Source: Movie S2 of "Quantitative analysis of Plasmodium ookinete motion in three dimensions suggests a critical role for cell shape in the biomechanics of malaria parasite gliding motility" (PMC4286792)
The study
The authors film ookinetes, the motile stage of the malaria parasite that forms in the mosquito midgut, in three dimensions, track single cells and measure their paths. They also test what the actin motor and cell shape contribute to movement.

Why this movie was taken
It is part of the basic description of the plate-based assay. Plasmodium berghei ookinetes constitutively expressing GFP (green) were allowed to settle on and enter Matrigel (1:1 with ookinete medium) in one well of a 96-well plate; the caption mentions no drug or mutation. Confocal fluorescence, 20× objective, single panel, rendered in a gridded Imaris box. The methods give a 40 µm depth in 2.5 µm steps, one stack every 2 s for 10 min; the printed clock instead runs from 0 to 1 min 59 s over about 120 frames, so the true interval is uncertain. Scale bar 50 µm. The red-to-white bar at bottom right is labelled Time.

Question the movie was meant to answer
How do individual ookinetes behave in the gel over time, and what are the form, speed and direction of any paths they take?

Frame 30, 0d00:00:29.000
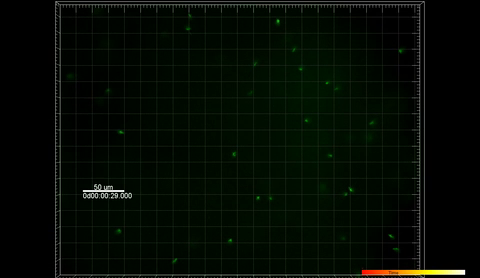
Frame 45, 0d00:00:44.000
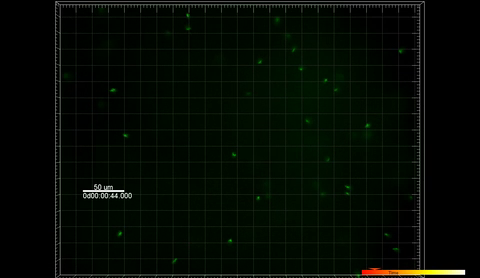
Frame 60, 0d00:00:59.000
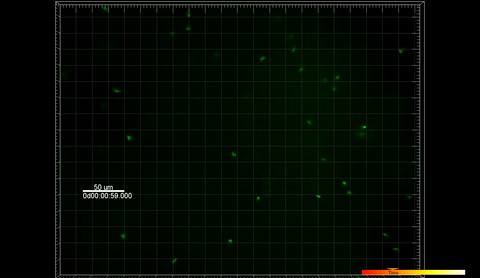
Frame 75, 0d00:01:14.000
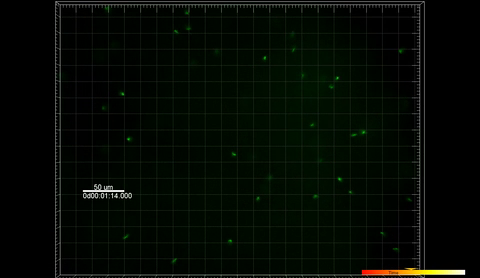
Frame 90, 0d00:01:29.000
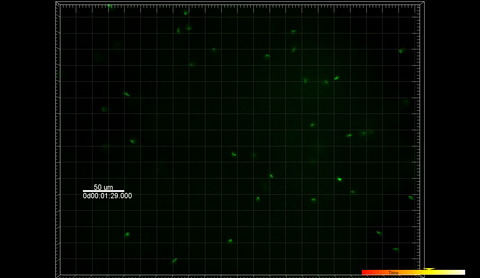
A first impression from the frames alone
A second ookinete joins the last stretch of an earlier parasite's path and fades from the sharp depth at nearly the same spot. Seen: the first parasite moves a few µm toward the top, sits at one place from about frame 44 to 58, and blurs out there by about frame 65. Its neighbour pauses, then glides toward that place, passes within roughly 1-2 µm of positions the first cell held around frames 24-44, reaches the same vanishing point at about frames 96-99 and blurs out there by about 103-113. The notes record the two losses separately but not that they share a site. Inference: the second cell may have followed a channel opened in the Matrigel, deposited surface material, or a local weak spot or pore in the gel. Trail following in gel would bear on how parasites exploit earlier breaches in tissue. Chance overlap in a busy corner, or crossing at different depths, remains quite possible with one example.

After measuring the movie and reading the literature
Two parasites' overlapping paths are mostly a projection
Two malaria ookinetes seem to share a path in a flat view of a gel, but a second view of the same recording puts the first overlap at different depths; only a final stretch of about 4 µm and a common exit point remain, and one such pair in a field this crowded could be chance.

What this movie cannot test comes first: true depth, gel structure and shed protein. The claim kept is about one pair among 97 ordered neighbour pairs in one field.

In the flat image the first reader was right. One ookinete rests at a point over frames 43-58 and blurs away by 67; a neighbour arrives later and blurs away at 103-109. Their rest points agree within 0.6 µm, with lags of about 50 frames.

Movie S3, the authors' tracking, shows the same field mirrored. Perspective in both views lets their mismatch rank depth. A third cell behaves as expected, appearing blurred at one extreme and later reaching the other. Both neighbours drop from one side to the other, at frames 37-41 and 77-85, but at matching depths their descents are 5-8 µm apart. Where the second first overlaps the first's earlier path, they are at different depths, and the rendering agrees: the earlier track is drawn in front of the later cell. For that stretch the first reader's own refutation is met.

A shared exit remains. The continuous depth-matched stretch is 4.4 µm. Shifted tracks match it in 21-25% of trials, or 14% when only the second cell moves. Depth-matched pauses on one spot occur once; shifted fields give at least one in 9.5% of trials at 0.7 µm and 17% at 1.5 µm. Depth is also least reliable there, since out-of-focus cells were wrongly placed at the boundary.

Several results point the other way. For this pair alone the exit match has a chance of 0.0003-0.0013. Long ungated sharing exceeded uniform placement (p 0.003; local shifts 0.053), and total depth-matched sharing gave p 0.008-0.028. Most of that excess involves a second pair that is a crossing. The second cell also passed 2.0 µm from the first cell's start at similar depth. These keep guidance alive at the exit, but the choice was made after seeing the pair.

Toxoplasma leaves protein trails in Matrigel, so trail use is plausible; I found no report of ookinetes doing it in the passages and abstracts searched. The source paper draws the tracks without comment in the text read; Figures 2, 4 and 6 and the supplement text do not address it.

Seen: convergence in projection, separate descents, one exit. Untested: cause. Chance is about 78% likely.

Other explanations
1. B guided by a channel or loosened gel left by A: about 10%. For: 0.6 µm agreement at the rest site; B approaches within 2.0 µm of A's start at similar depth. Against: it does not then follow A's descent.
2. Pre-existing weak spot or pore: about 8%. For: same exit site and face. Against: 1 of 97 ordered pairs shows it. Of 16 interior losses, the only other close pair (5.0 µm) is probably one cell lost and found again (tracks 31 and 44; inference).
3. Deposited surface material: about 3%. Toxoplasma leaves such trails in Matrigel; nothing is labelled here.
4. Tracking swap, drift or repeated frames: about 1%. A is gone before B arrives, image fits and authors' spots agree, frames are not repeated.

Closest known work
Nearest: PMC3906025 (opened at keyword passages): all Toxoplasma tachyzoites analysed left surface-protein trails along left-handed corkscrew paths in Matrigel. Same kind of gel; different organism, and no second parasite following a trail in the passages read.
PMC4286792 (source, opened): same field; random directions; path sharing not tested in the text read.
PMC9839348 (opened at keyword passages): Toxoplasma pulls matrix inwards and sheds helical trails; authors argue against squeezing through pores.
PMC7471008 (opened at keyword passages): one ookinete may invade several midgut cells in sequence; not sharing between parasites.
PMC8033522 (opened; no match for path-sharing words); abstract: ookinete path adapts to gel elasticity.
PMC11934331 (opened at keyword passages): nothing relevant.
PMC3116815 (abstract only): obstacles guide sporozoites.
Left as new: only an unproven, possibly chance, common exit of one ookinete pair.

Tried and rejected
Lagged sharing over the field: two pairs at 1.5 µm. The second (tracks 15 and 12) is a crossing on inspection with 3.7 µm of contiguous depth-matched contact; its 9.9 µm figure in checks was a bounding extent, not a continuous path. The same extent measure for A-B gives 14.8 µm at 2.5 µm radius and 18.0 µm at 4 µm, because it joins the start and exit encounters; the contiguous values are 6.1 and 9.7 µm. The a check p values therefore use a lax measure.
Absolute z rejected: A and B cross most of the q range in about 8 frames, too fast for about 10 µm/min gliding unless z saturates. q only ranks depth. It is less steady for some near-stationary cells (sd 0.002-0.012, worst near the image centre at radius 59 px). Net motile displacement of 27 µm per 120 frames, against 66 µm in 10 min, fits about 2 s per frame (inference).

